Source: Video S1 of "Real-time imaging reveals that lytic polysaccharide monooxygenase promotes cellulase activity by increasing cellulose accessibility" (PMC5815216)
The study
The authors use high-speed atomic force microscopy (AFM) in liquid, at room temperature, to image bacterial microcrystalline cellulose (BMCC, made by Gluconacetobacter xylinus) with TrAA9A, a lytic polysaccharide monooxygenase from Trichoderma reesei, and with a cellobiohydrolase. There are no living cells.

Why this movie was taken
It is one of the recordings of TrAA9A alone on BMCC, fixed on a poly-lysine-coated slide. The cellulose forms ribbon-like structures. Single TrAA9A molecules are predicted to be about 6 nm across. There is no fluorescent label: colour is surface height, dark low and pale high. One panel; printed colour bar -15 to 30 nm, scale bar 120 nm. Recorded at 128 x 64 pixels, 17-Hz scan rate, for about 10 min; played at about 650 times actual speed according to the caption. No clock is printed and the time since enzyme addition is not given. The caption's 100-nm height scale does not match the printed bar.

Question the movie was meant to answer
How do individual TrAA9A molecules behave on the cellulose surface over time?

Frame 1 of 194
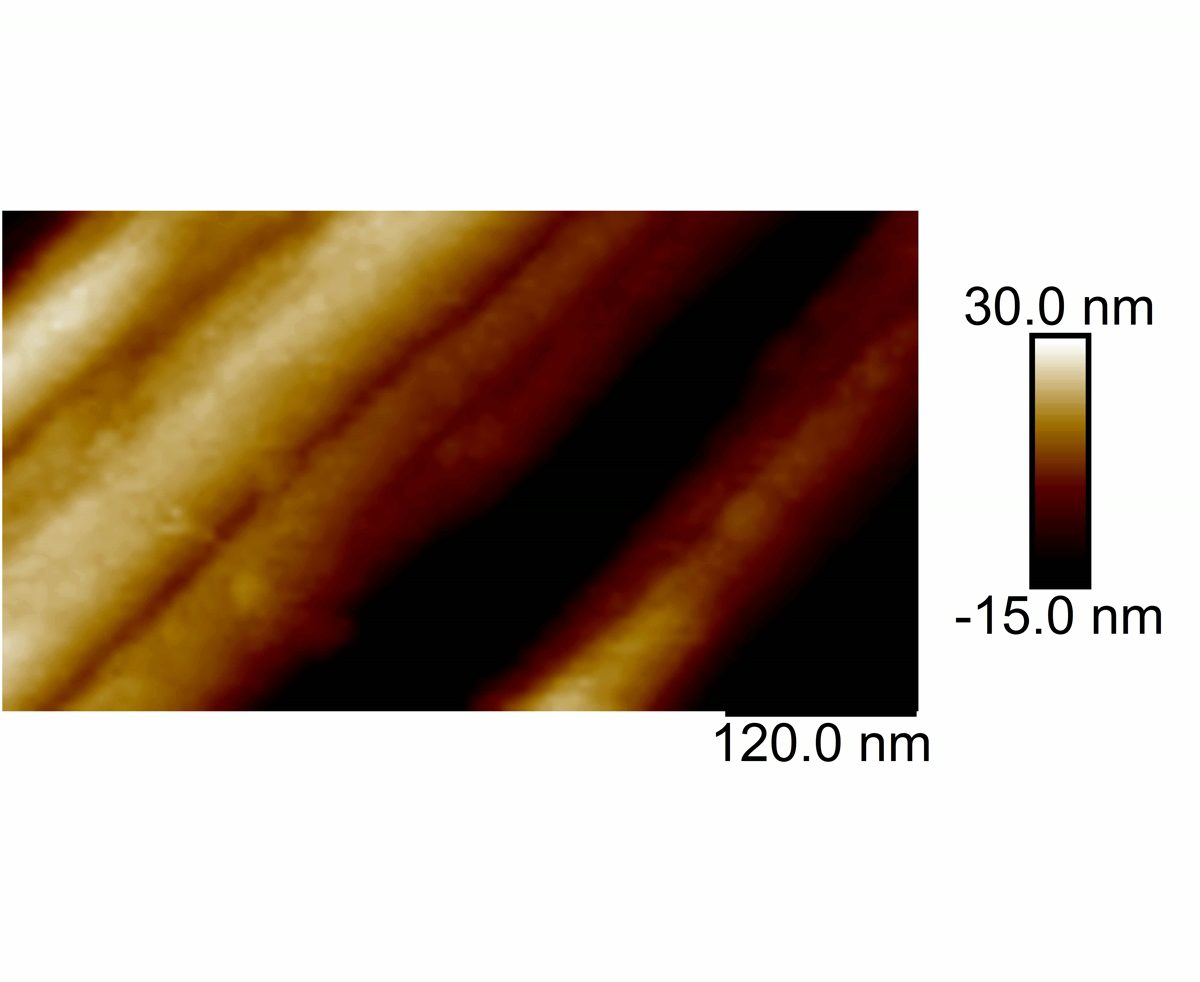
Bacterial cellulose, spun by *Gluconacetobacter* as bundled microfibrils, is the solid substrate here, and TrAA9A is the fungal enzyme meant to act on it. Glucan chains pack side by side into crystalline microfibrils, which associate into the ribbons that cross this field in parallel. Narrow grooves run lengthwise between raised strands, while the low gap separating the main bundle from a thinner ribbon is probably the slide or deeper-lying material.

From other work, AA9 enzymes dock a flat, copper-bearing face on the crystal surface and, given a reductant and O2 or H2O2, oxidatively break glycosidic bonds without first pulling a chain loose. TrAA9A also carries a small cellulose-binding module. The experiment asks whether individual molecules stay put, hop, slide or cluster, and whether the ribbon changes beneath them.

At this point the ribbons are continuous, with no obvious cut across them. Small rounded bumps sit on several strands, including one on the crest of the thinner ribbon. They could be bound TrAA9A, but they look broader than 6 nm, so tip broadening, small clusters or native cellulose roughness are also possible. With pixels of roughly 4 to 5 nm, one frame cannot decide; bumps that arrive, move or leave would favour enzyme.

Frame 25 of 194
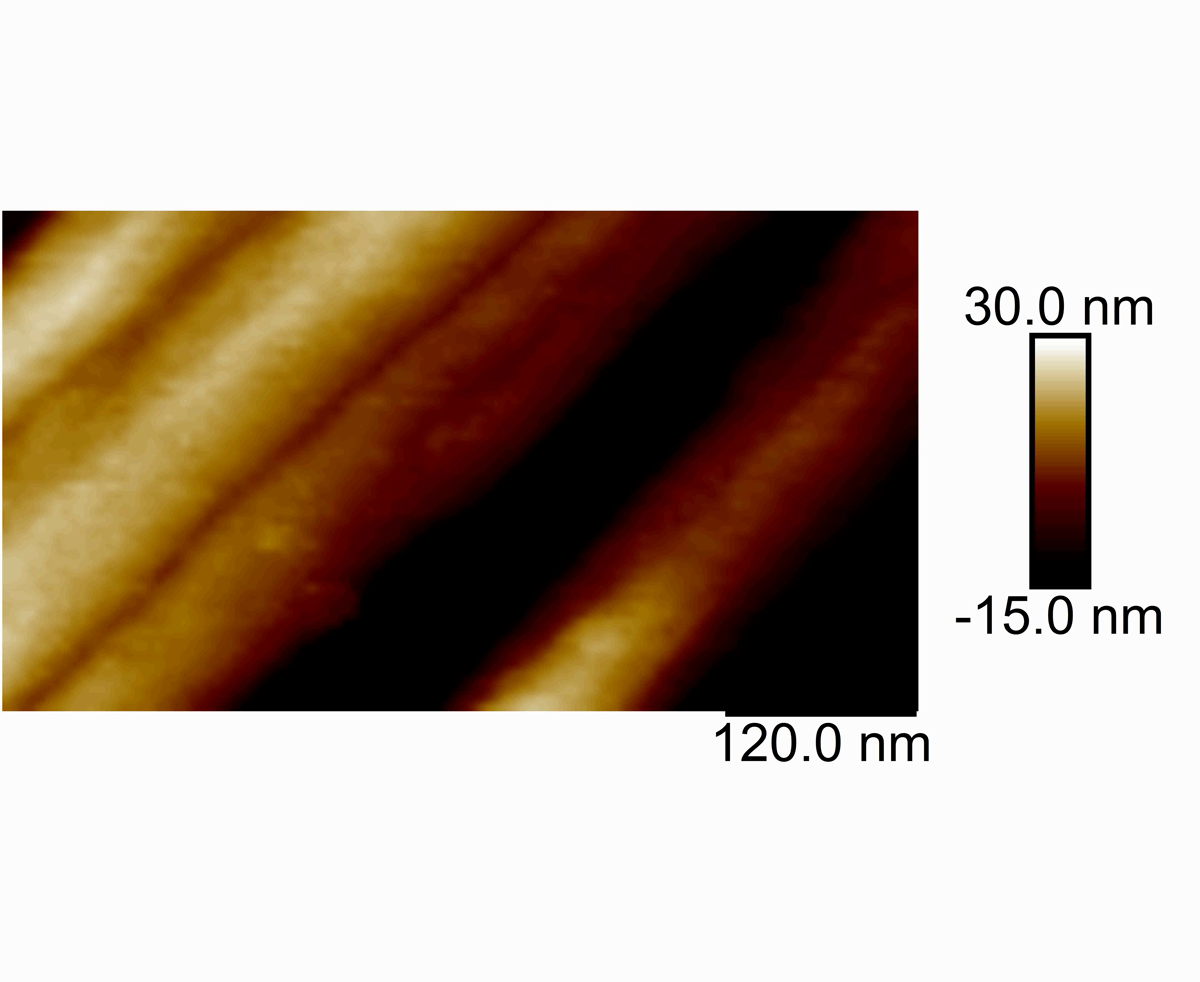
Some of the bumps now travel along the cellulose, as loosely held TrAA9A, alone or in small groups, could do. The bump on the thinner ribbon's crest glides nearly 40 nm along the axis in the first 35 to 40 s, about 1 nm/s and away from the ribbon's higher end, then fades. The bump on the bundle's lower strand stays put for almost a minute, then shifts some 30 nm the same way over the last 15 to 20 s and can be followed step by step. The rough patch on the low flank stays in place, so drift does not explain this.

The edge protrusion also proves removable. It vanishes at about 35 to 40 s, and after 20 to 25 s a particle nearly 10 nm tall lands beside its place and the protrusion is back. Briefer particles beside the groove come and go.

Motion could be diffusion guided by ridges, or a push from the tip, which a shared direction would also fit. In AFM of two other AA9 enzymes, bound molecules did not move (PMC5638905). The ribbons remain uncut.

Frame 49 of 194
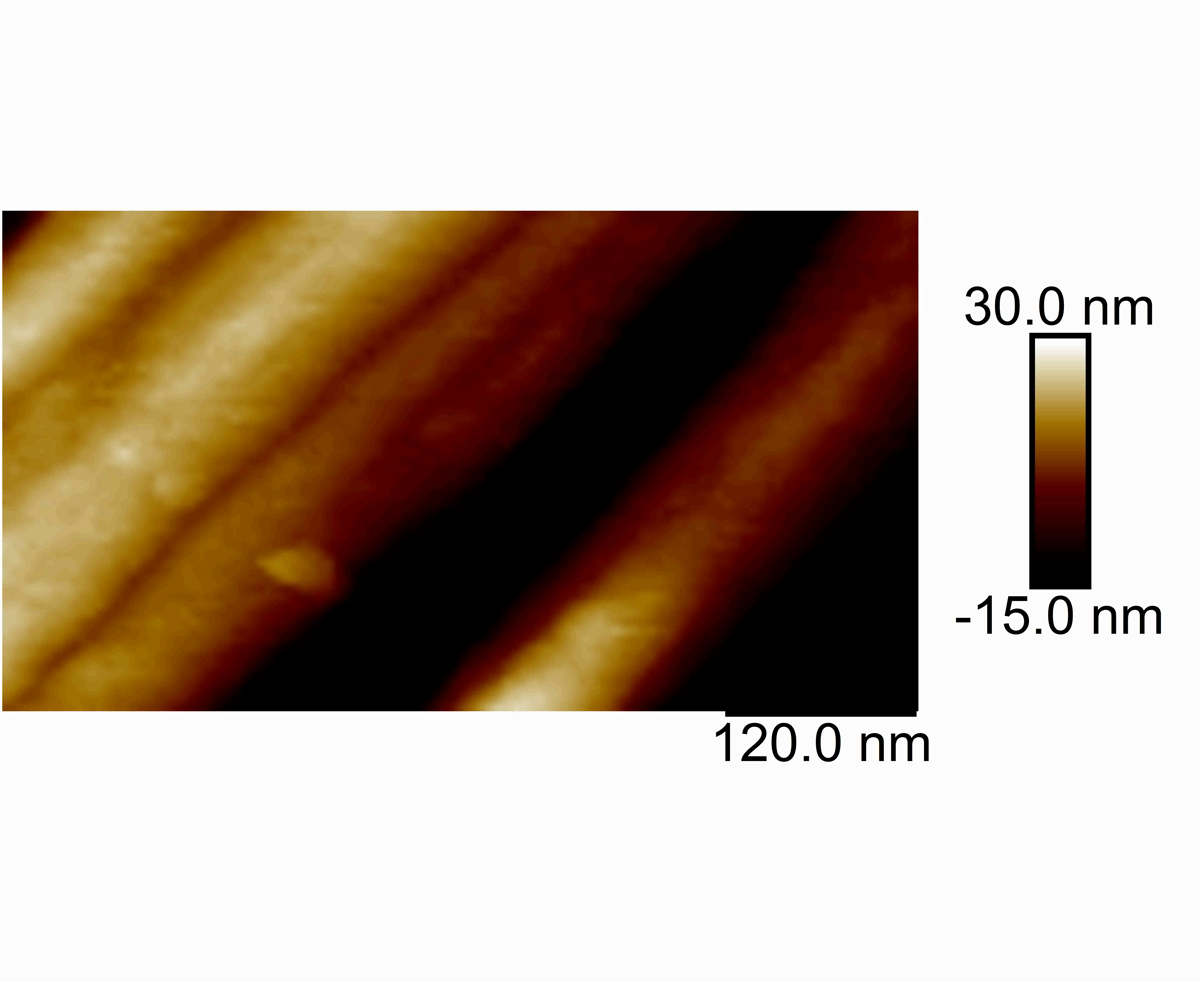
The cellulose surface now looks like one that enzyme visits repeatedly, rather than one it coats. The particle on the bundle's lower strand is lost almost at once. At the edge protrusion, which persists through this interval, a small bright cap shows once near the middle. Then, by the last few seconds, a much larger particle appears beside it, on the same strand.

The newcomer stands about 9 nm above the strand and spans roughly 35 to 40 nm. That is too tall and too broad for one 6-nm TrAA9A, so it is probably a cluster, broadened by the tip or by moving during the scan; a loosened cellulose fragment is also possible.

On the main bundle's high strand, small particles come and go at first, and a pair now sits there, one on the crest and one nearer the groove. Similar spots were there a few frames earlier but were indistinct in between, so rebinding and brief masking both fit.

Because the protrusion left and returned earlier, it may be bound material rather than a fixed step, and newcomers may join it. The ribbons show no break, so binding is visible but cleavage is not.

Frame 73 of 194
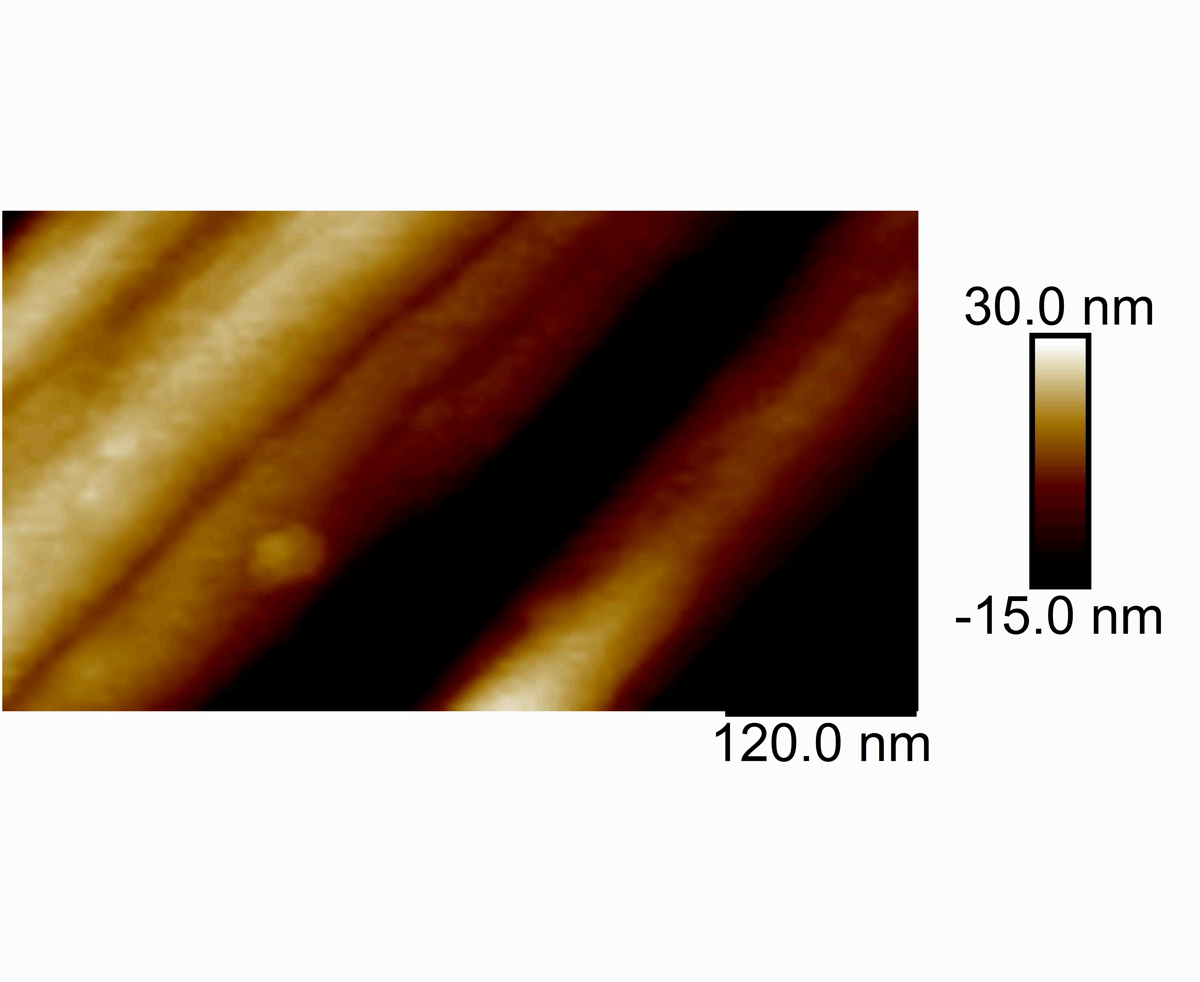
TrAA9A, or a small group of it, probably leaves and re-occupies one site on the bundle's lower strand, then holds on there. The large particle is gone about 15 s after the last note, leaving the edge protrusion. Broken scan-line streaks then mark the site, as expected if something loosely held moves faster than the tip can image it. A ragged particle follows, which rounds up and stays 8 to 9 nm tall for the last 30 to 45 s.

This second occupancy strengthens the idea of a favoured site. The particle spans about 35 to 40 nm, so a cluster broadened by the tip, or a loose cellulose fragment, remains likely. Once it has rounded up, the edge where the protrusion stood lies flush. The particle's centre is some 35 to 40 nm away, probably too far to hide it, so the protruding material has more likely left or been drawn up into the particle. A brief bright peak coincides with a streak across the ribbons, so it is not evidence of another arrival.

Of the earlier pair, the spot nearer the groove fades, while one on the high strand's crest returns at the same place through most of the interval, so stays differ from site to site. The ribbons remain uncut.

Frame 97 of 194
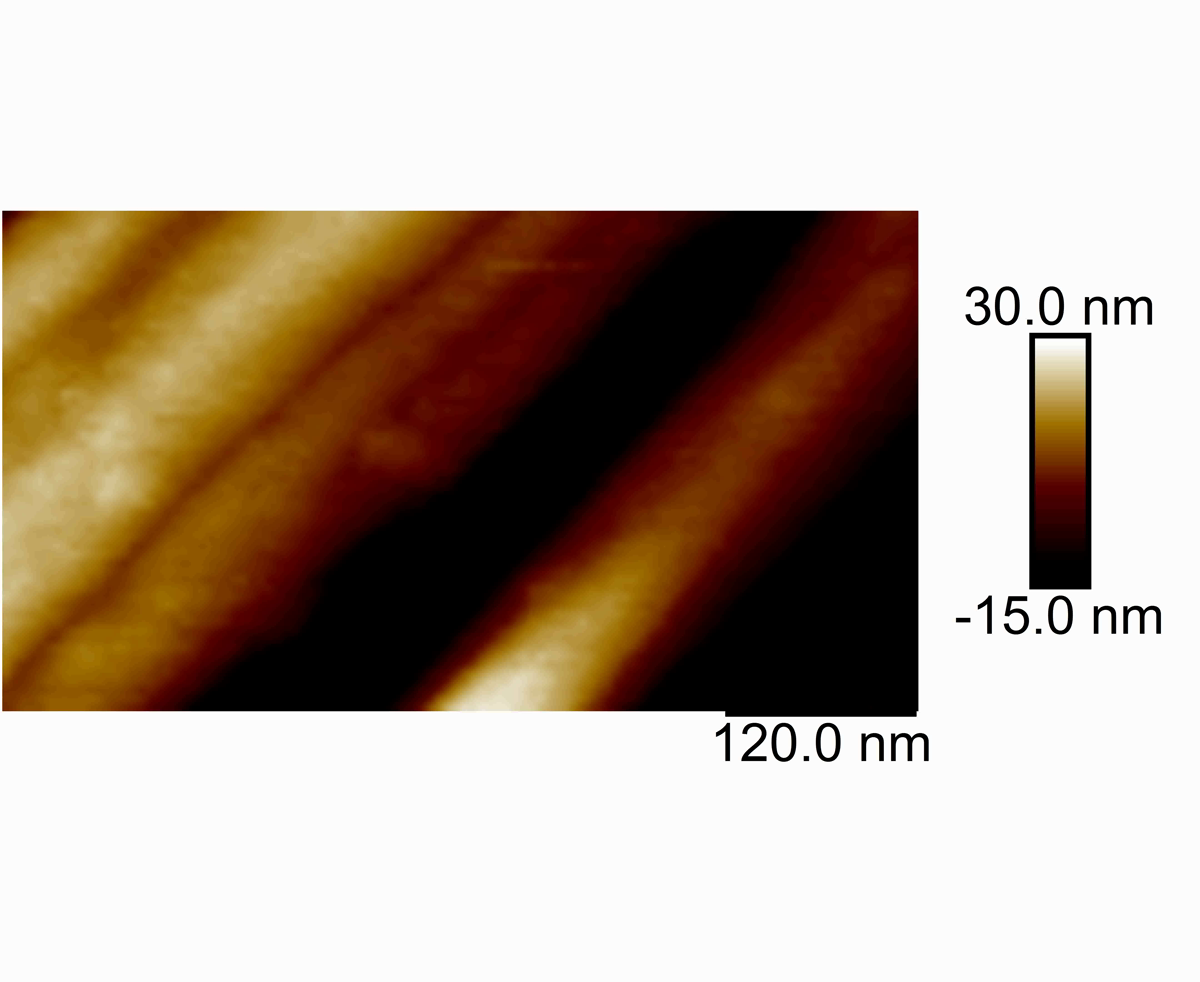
TrAA9A, or a small cluster of it, lets go of one site while the low flank is rearranged and the edge protrusion moves. The large particle deforms and is gone within about 12 s, and the protrusion is back. A ragged particle then returns to the site for one brief visit, about 30 s in, while the protrusion stands beside it, so by then they are separate objects.

On the flank, the rough patch that had stayed put since the start rises, shifts some 20 to 30 nm away from the vacated site, then disappears. Meanwhile a new bump appears on bare surface about 100 nm from that site and holds for about 50 s. The patch was therefore not permanent: bound material may have moved or exchanged, or a cellulose chain bundle may have been lifted and relaid.

In the last 20 s or so the protrusion slips about 35 nm along the edge, away from the flank bump, which keeps its place, so drift does not explain it. Bound enzyme sliding, a moving chain end and a push from the tip all fit.

A broader patch on the high strand now shows in nearly every scan for about 35 s, a longer stay than before. No ribbon is cut.

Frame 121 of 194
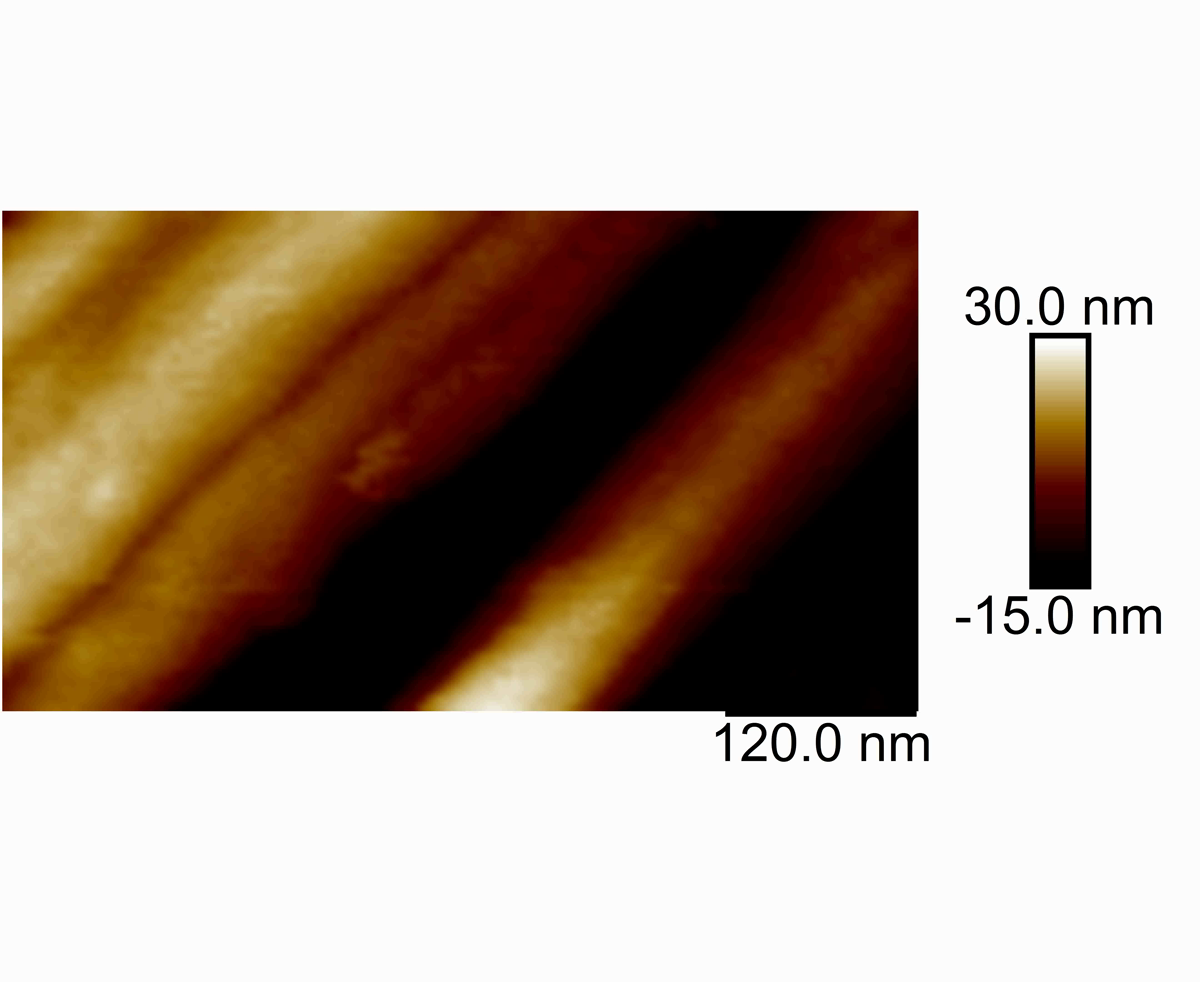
TrAA9A, or small groups of it, now shows both brief and long stays on the same bundle. A large particle, about 7 nm tall and 30 to 40 nm across, stands on the lower strand's crest and is gone within about 15 s. It lay some 60 to 70 nm from the edge protrusion, which keeps its new position, and about 55 nm from the earlier large particle's site, so more than one landing place exists.

A smaller bump farther along, close to the groove, was visible before and alongside the large particle, so it is not that particle after a hop. It is seen on and off at one place for about 50 s and is missing now.

The high strand's spot appears in most scans throughout, making a stay of nearly two minutes. The flank bump stays too, by now over two minutes, and late on shifts roughly 10 to 15 nm toward the protrusion and becomes ragged. Both could be tightly bound enzyme. For the flank bump, loosening under the tip fits the ragged end, but a frayed chain bundle could look the same. No ribbon is cut.

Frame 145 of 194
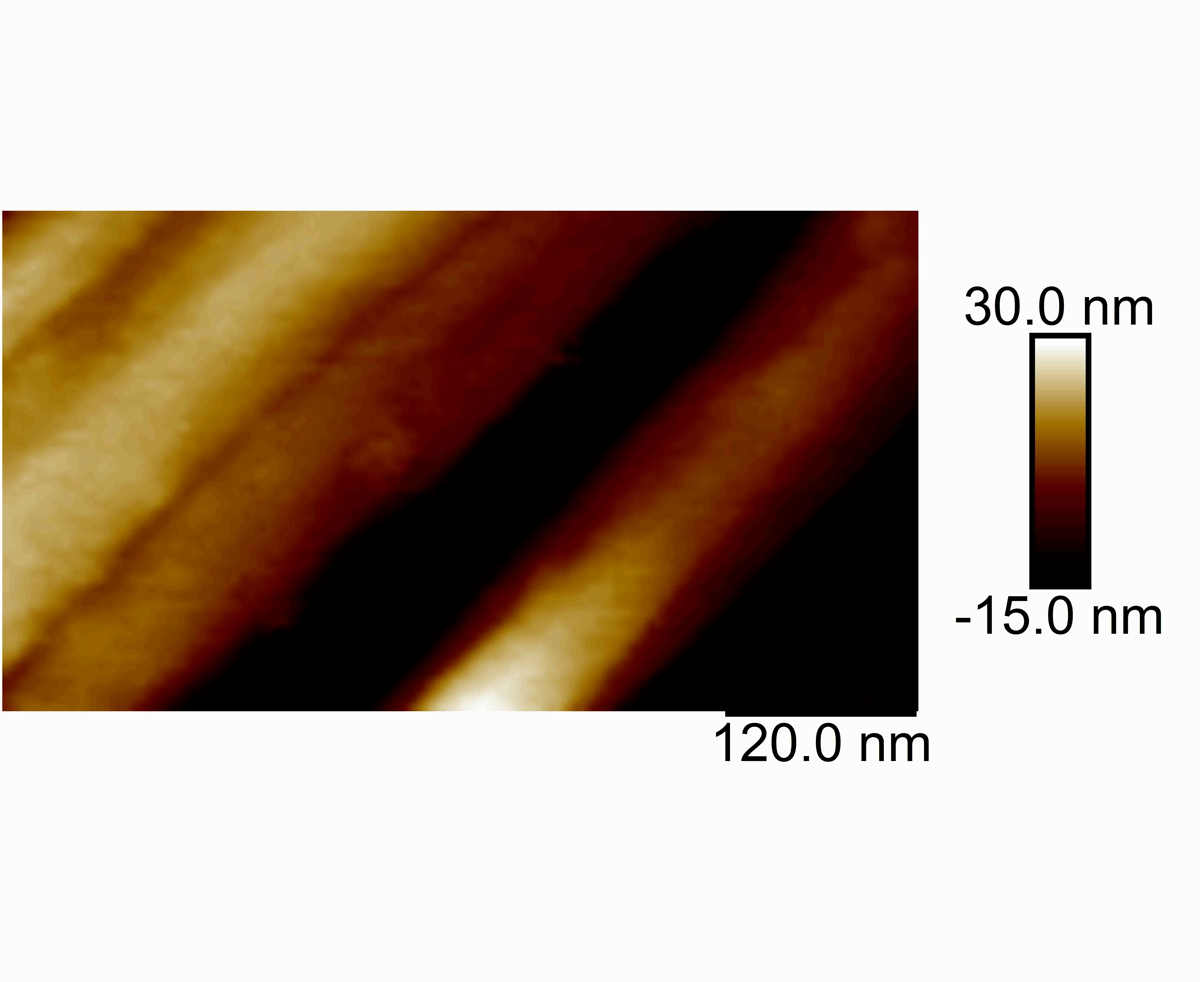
TrAA9A, or a small group of it, probably keeps hold of a site on the main bundle's high strand. The spot present at the last note broadens within about 25 to 30 s and lies closer to the groove than when it first settled. It dims around 50 s, is clear again about 12 s later and is weak but not lost now, which makes a stay of about three minutes. The dimming could be brief masking or quick release and rebinding. Its slow shift across the strand, some 20 nm since it settled, could be creep of bound enzyme, or exchange between neighbouring sites.

On the lower strand, the smaller bump close to the groove returns to the same place and is seen on and off for about a minute, again suggesting a favoured site.

The flank bump is less steady. It is ragged at first, flattens while the high-strand spot is clear, stands up ragged, flattens again, and ends as a low, rounded mound. Loosely held enzyme rebinding at one site would do this, but so would a tethered cellulose chain bundle that lifts and resettles.

A tiny nick at the bundle's lower edge appears only in the current frame and follows a scan line, so it is not evidence of cleavage. The ribbons remain continuous.

